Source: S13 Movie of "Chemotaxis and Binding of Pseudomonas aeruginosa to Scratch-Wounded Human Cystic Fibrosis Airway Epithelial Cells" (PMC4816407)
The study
The authors scratch-wound confluent layers of the human cystic fibrosis airway line CFBE41o-, grown on coverglass, with bacteria already in the bath. They film the bacteria before and after wounding, and compare strains with mutations affecting chemotaxis signalling, amino acid sensing, flagella or pili.

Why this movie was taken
It is part of the comparison of motility and pili mutants. The bacteria are PAKΔfliC (no flagellin), stained green with Syto 11, at 2 bacteria per cell; the file appears in greyscale. Any separate dye in the epithelial cells is not stated for this movie. Single panel, 20x objective, focused about 2–5 µm above the cell layer. The Methods give one image every 20 s, so 60 frames would be about 20 min; the caption says a needle wound was made after 5 min (about frame 15 if that interval holds). No clock or scale bar is visible in the first or last frame.

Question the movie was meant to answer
How do bacteria lacking flagellin move and distribute over the cell layer before and after a scratch wound, and does wounding change this?

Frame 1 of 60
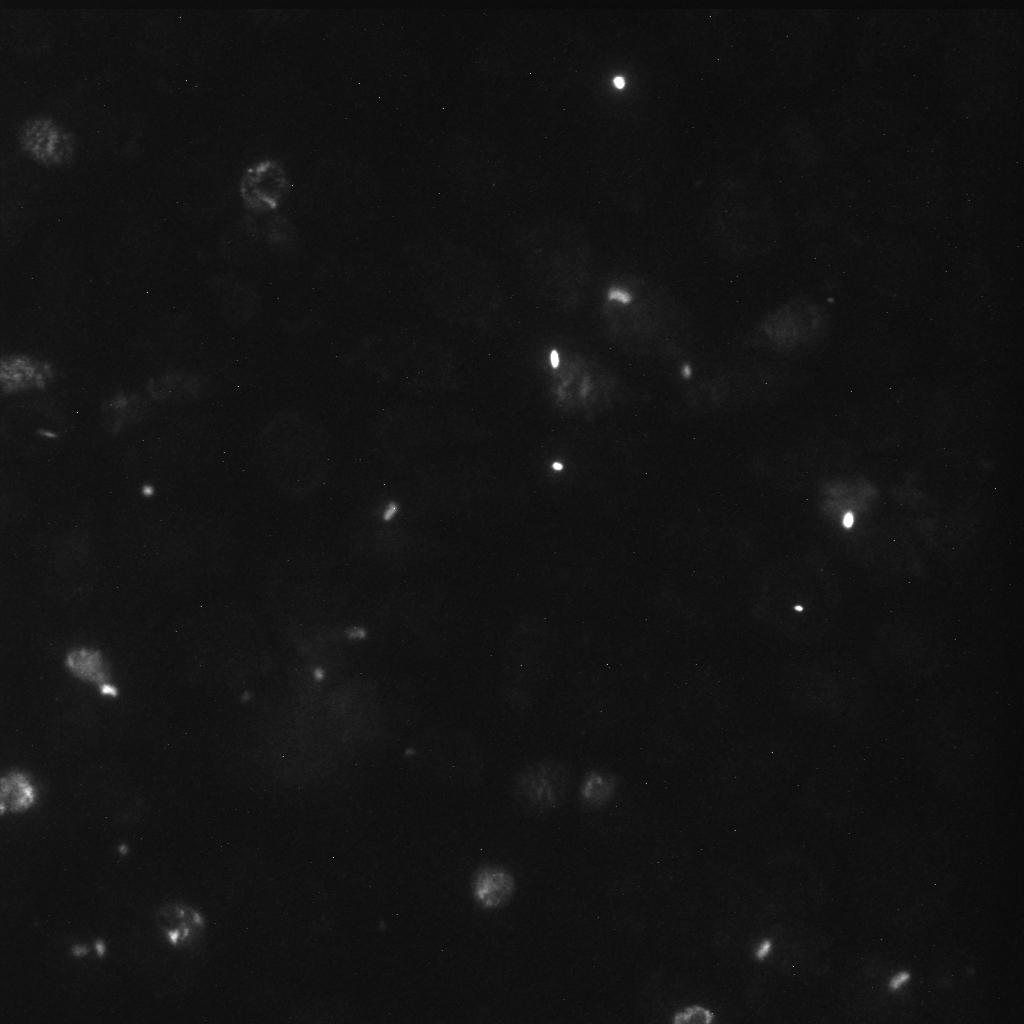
The system is a confluent sheet of cystic fibrosis airway cells with *Pseudomonas aeruginosa* in the fluid above it. Wild-type *P. aeruginosa* swims with a single polar flagellum, steered by chemotaxis signalling, and crawls on surfaces by extending and retracting type IV pili. PAKΔfliC makes no flagellin, so it has no filament to swim with. It should reach the epithelium only by settling, diffusion or fluid flow, and any active movement would need pili gripping a surface. Wounded cells probably release amino acids and other attractants, so the needle scratch will test whether bacteria can gather at damage without swimming.

The layer is still unwounded: very faint rounded cells lie all over the field, with no bare patch or edge. Syto 11, a nucleic acid dye, marks about twenty compact spots and short rods, most likely bacteria, scattered singly or in small clumps with no common gathering point. A few lie against brighter, mottled round bodies. These are probably epithelial nuclei or damaged, rounded cells that have taken up dye leaked from the bacteria, since most neighbours take up very little. Blurred spots may be bacteria above or below focus. One frame cannot show whether any are attached or moving.

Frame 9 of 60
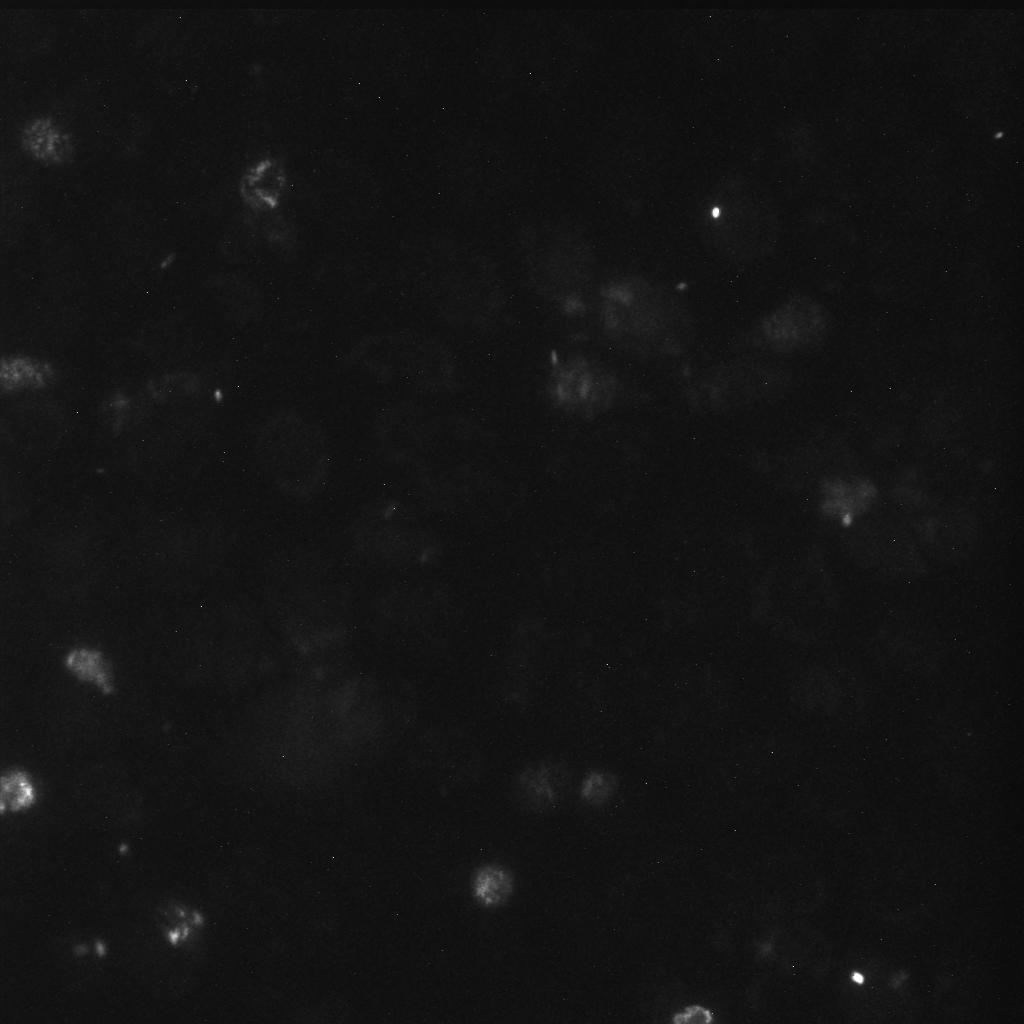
The bacteria fall into two groups: some held against the epithelium and others carried over it by fluid, as expected without a flagellar filament. Several unattached bacteria travel in nearly the same direction while the epithelial nuclei or rounded bodies stay fixed, so neither stage drift nor individual swimming explains the motion. The fastest covers about ten widths of these bodies in eight intervals, far slower than known *P. aeruginosa* swimming. Different speeds along a shared heading suggest slow bath flow, probably faster farther above the cells. One drifter passes stationary bacteria without joining them, and another bacterium enters the field along the same course.

The stationary bacteria, including two beside mottled bodies, keep their places, so they are probably attached, perhaps through type IV pili. Most dim to between a tenth and two fifths of their starting signal while the bodies hold theirs, yet two near one mottled body keep three quarters or more. Bleaching alone should fade bacteria under the same light more evenly, so Syto 11 leakage or differences between the cells probably contribute; dimming alone does not show detachment or death. No wound is visible yet, so this drift is the baseline.

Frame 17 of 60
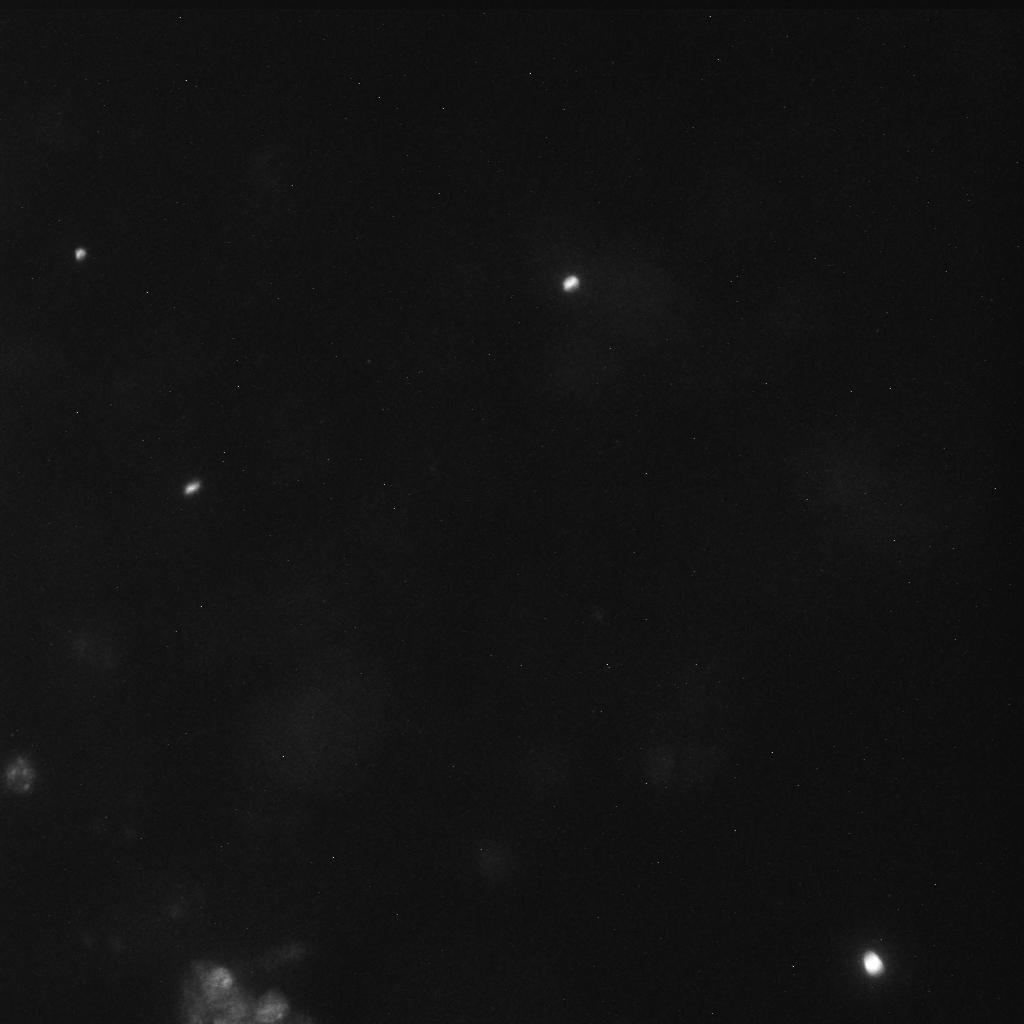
The needle has just injured the epithelium and stripped cells from one corner of the field. Between frames 16 and 17, near the expected wounding time, two bright epithelial bodies and the faint cells around them vanish from this sector, leaving it featureless. A clump of several rounded, stained bodies appears at its border, in better focus than the layer, so it is probably a torn group of cells lifted upward. The wound margin therefore crosses the field, although out of focus.

Elsewhere the epithelial bodies survive as faint blurs near their old positions, slightly displaced together, so a focal change or layer shift adds to the true cell loss. It hides most attached bacteria, but near one surviving mottled body faint doubled spots lie where two had been attached, displaced about as far as the body; they have probably stayed on.

Until frame 16, PAKΔfliC kept being carried in the shared direction, with several bacteria crossing on nearly parallel paths, which supports bath flow. The four bright particles now in focus cannot be matched to earlier ones and lie scattered, none against the clump. Any attractant released has had too little time to be judged, and the needle itself probably stirred the fluid.

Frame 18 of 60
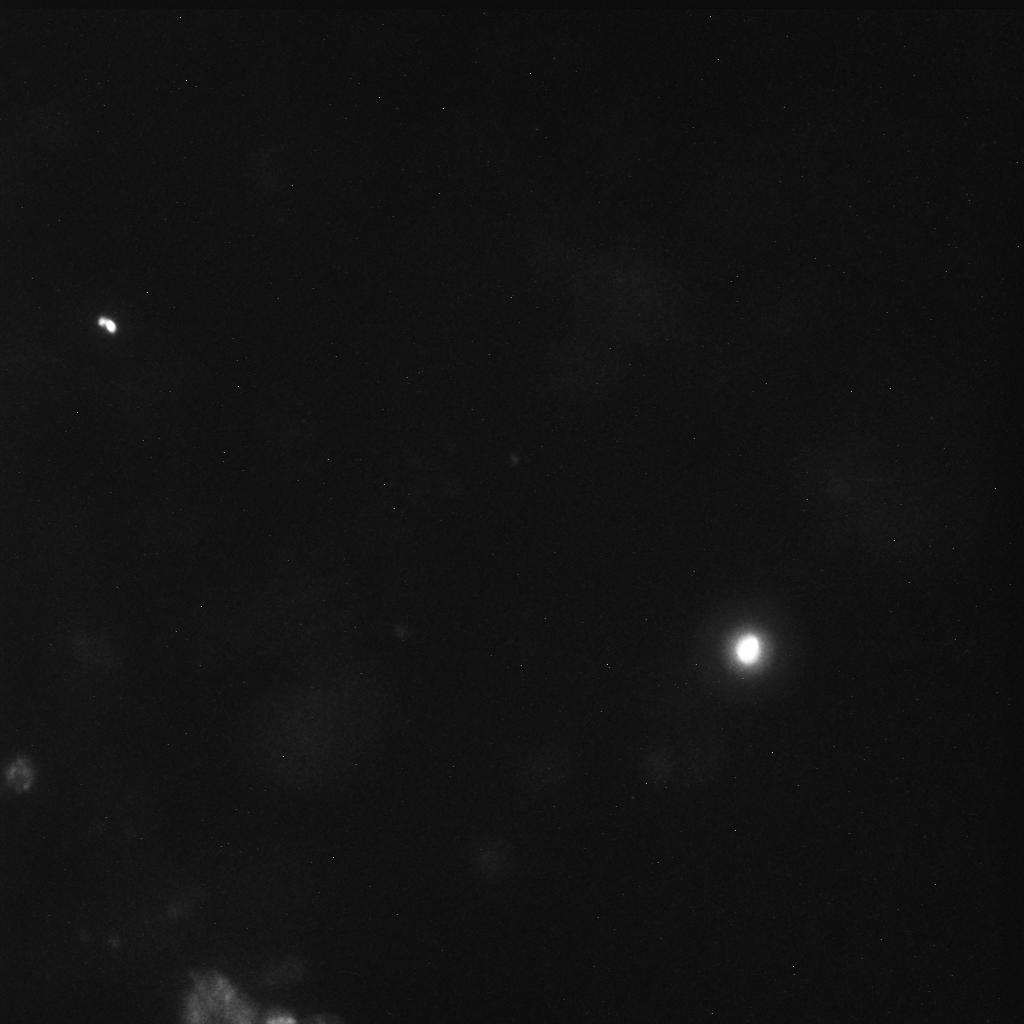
The needle has set off a surge in the fluid above the injured epithelium, which moves the suspended PAKΔfliC faster than before wounding. All four bright particles have left their places within one interval, while the mottled body and the blurred nuclei hold theirs, so the stage did not move. A two-lobed particle and a much brighter one now lie in focus. If they are two of the earlier four, matched by brightness, they have travelled about five and nearly nine nuclear widths on almost the same heading, turned to one side of the pre-wound drift. A shared heading at unequal speeds fits flow better than swimming, which these cells lack the filament for.

The torn clump has shifted slightly and its outlines have changed, suggesting cells loosely tethered and still moving. No bright particle lies against it, so there is no sign yet of gathering at damage.

I earlier called all the bright particles bacteria, but the brightest one now is nearly as wide as a nucleus; it could be a bacterial aggregate or a stained fragment of an injured cell, enlarged by glare.

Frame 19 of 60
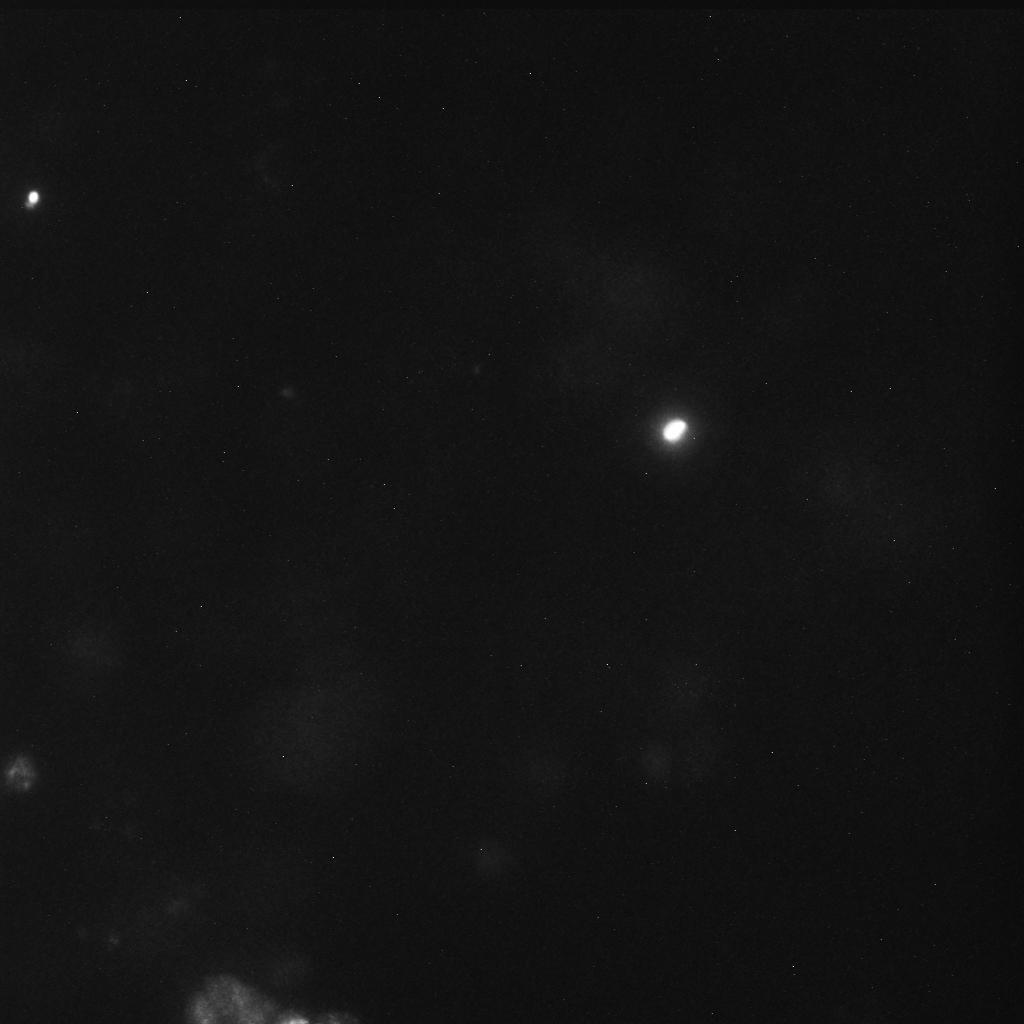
Bulk flow is now carrying the suspended material over the injured epithelium, on a heading about 50 degrees to one side of the pre-wound drift. The two-lobed particle and the very bright one travel along similar headings, as do two fainter particles, while the nuclei and mottled body stay put, which excludes stage drift. The bright particle covers about six nuclear widths in this interval, still well above the fastest drift before wounding, so needle stirring probably drives the fluid. That is less than its previous step, and the two-lobed particle slows too, so the surge may be starting to fade. Unequal distances fit flow that varies with height. Both bright particles have also changed orientation, as passive objects tumbling in shear would, so the motion needs no flagellum.

Along the wound margin, a group of blurred nuclei is brightening while others hold steady, so these cells may be admitting Syto 11 through torn membranes, or shifting into focus. The torn clump shifts slightly the other way and changes outline, so it is probably tethered and settling or recoiling. The particles move away from it, showing no attraction to this damaged tissue.

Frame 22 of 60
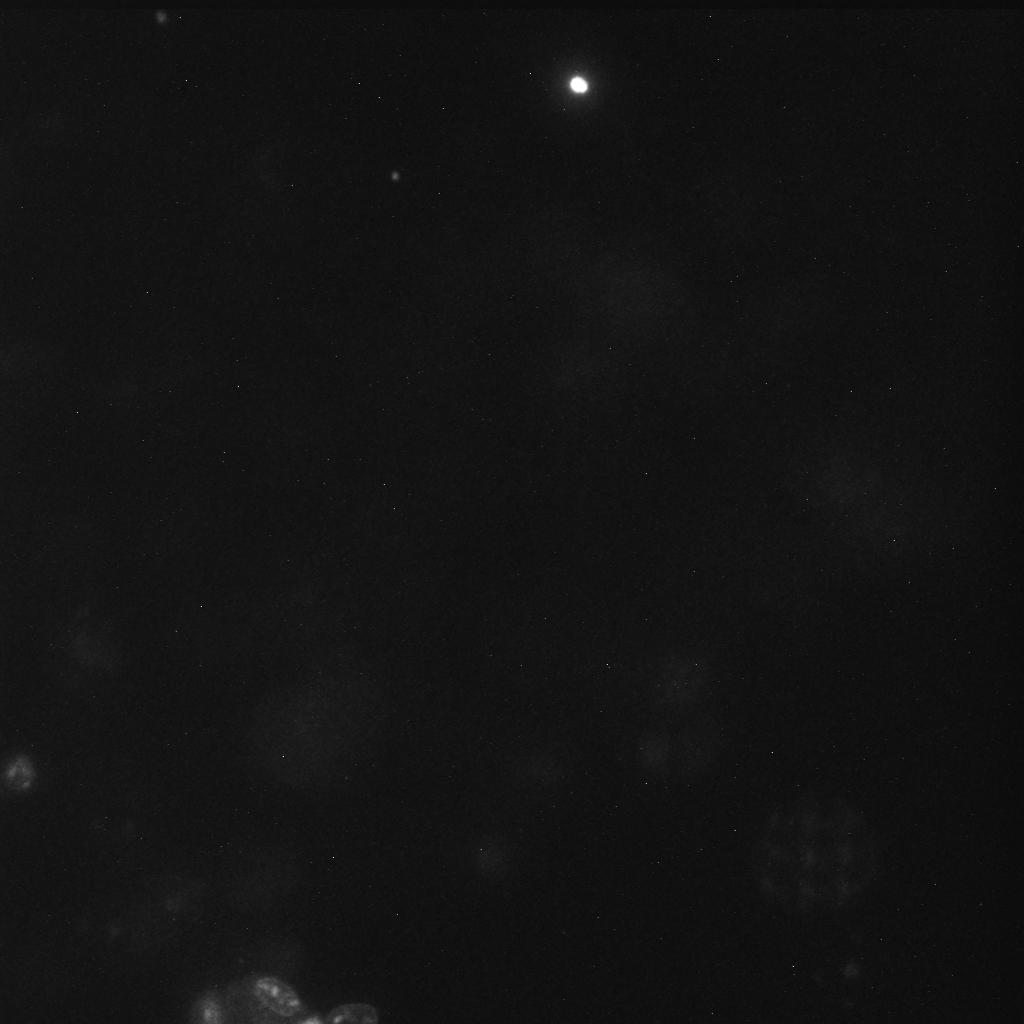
Bath flow still carries the suspended PAKΔfliC and debris over the injured epithelium, but the surge after needling is probably dying down. The very bright particle covers less distance in each interval, ending at about half its initial step, and one faint bacterium-sized particle also slows. A second keeps a steady, slower pace and another barely creeps, all past fixed nuclei. The two that slow also swing toward the pre-wound direction, as expected if the needle's push is fading. These continuous tracks support the particle matches made earlier. The unequal speeds fit flow that weakens toward the cells; sinking into slower fluid could also explain some of the slowing. The bright particle keeps turning, as expected of passive tumbling, but could still be an aggregate or cell debris.

At the wound margin, one of the newly visible nuclei has become much brighter than just after wounding, while older ones keep their signal; dye entry through damaged membranes or a change in height could each do this. In the torn clump, oval, mottled nuclei come into focus, so those cells are probably rotating or shifting in height. No bacteria gather at either place. A new grid-patterned disc is probably a stained body far out of focus, its grid an optical artefact.

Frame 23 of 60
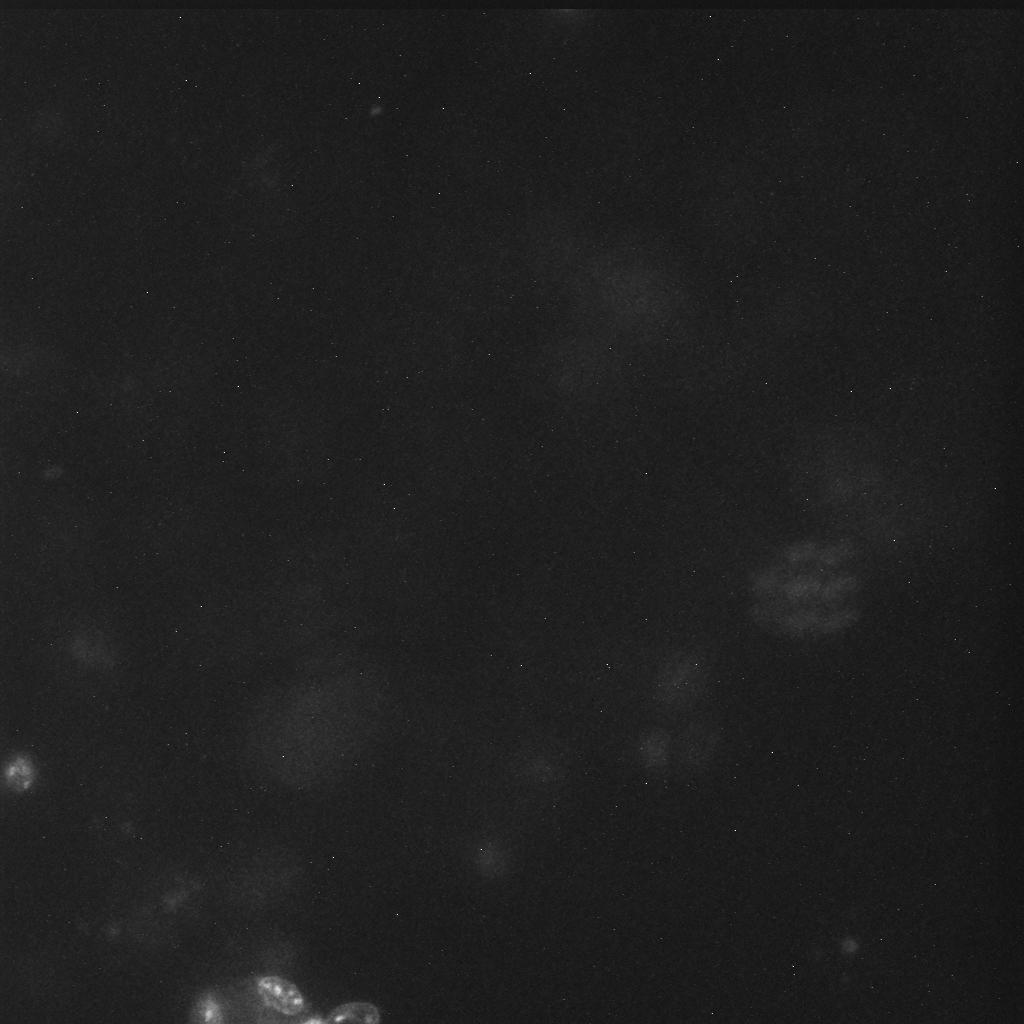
Fluid is still carrying PAKΔfliC and other suspended material over the injured epithelium on roughly shared headings, and the flow is probably layered. The grid-patterned disc proves to be a drifting object: it travels about seven nuclear widths in this interval. A bacterium-sized particle covers about two, and the slow one less than one, while the blurred nuclei stay fixed. The disc's heavy blur fits a body high above the cells, where flow would be fastest; it narrows slightly, so it may be sinking toward focus. Because it travels in that faster layer, its speed does not contradict a fading surge lower down, where several particles had slowed together.

The very bright particle has now left the field along its course. The epithelial nuclei did not necessarily take up more dye in this step, because the whole image brightened together, probably from display rescaling.

The torn clump barely shifts, and no bacteria gather at its exposed nuclei. Transport still looks passive, with no visible response to damage.

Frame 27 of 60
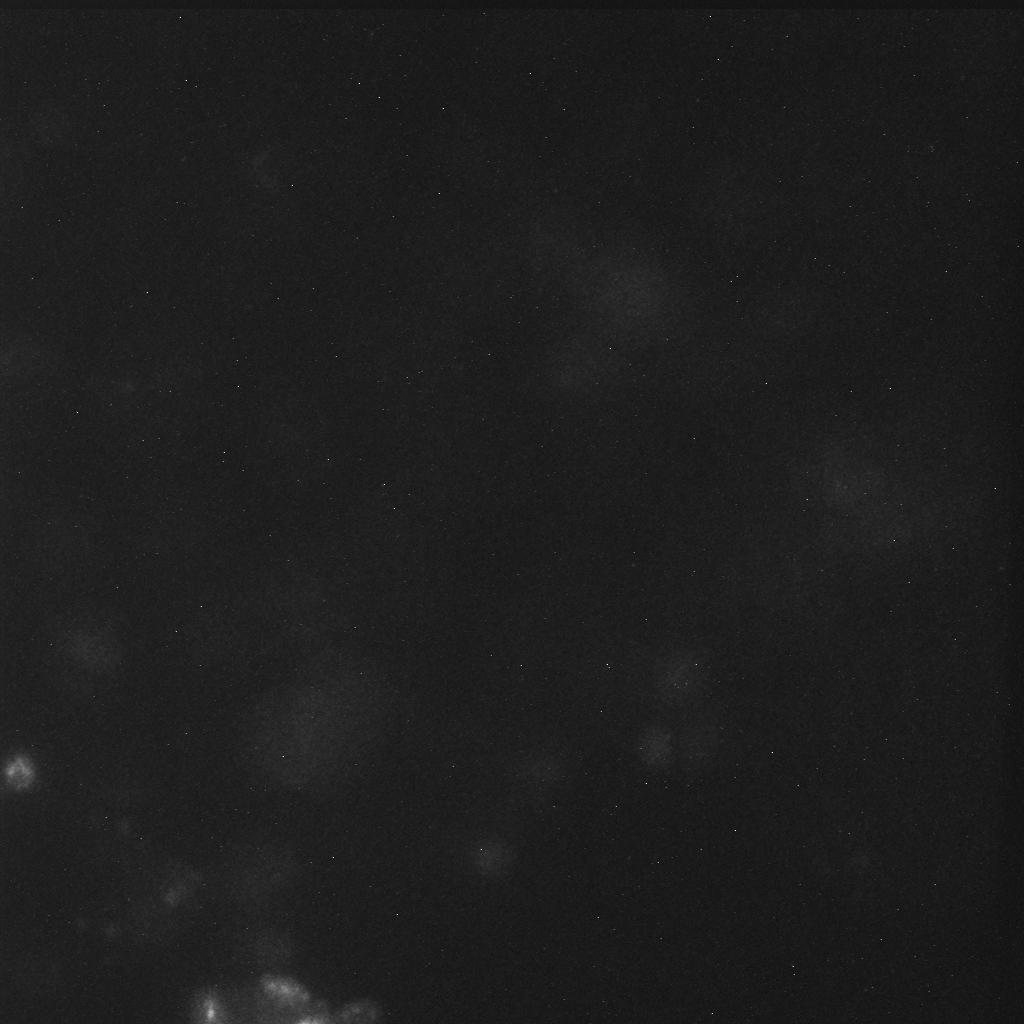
Flow is still carrying suspended material over the injured epithelium, and bacteria remain scarce near the damage. The grid-patterned disc crosses about six and then between five and six nuclear widths and is gone by frame 26, so fluid was still moving fast at its level through frame 25. Counting its earlier step, it has slowed by about a fifth while narrowing, which a fading surge or sinking into slower fluid would each produce.

The slow bacterium-sized particle keeps its heading, advancing only about half a nuclear width per interval. That steadiness fits a slower layer nearer the cells. If nuclei are roughly 10 µm wide and frames 20 s apart, it moves near 0.3 µm/s, still far above the 5–13 nm/s average of pilus-driven crawling measured on polymer surfaces (PMC8291582), so crawling is unlikely. It fades and blurs, probably by leaving focus, perhaps with some bleaching.

The torn clump hardly moves, but its nuclei lose their mottled detail, and so does the separate mottled body. This shared blurring suggests a focal shift rather than nuclear breakdown, and focus may also have contributed to the rotation I inferred earlier. No bacteria visibly collect at the clump, although poorer focus makes faint ones easier to miss.

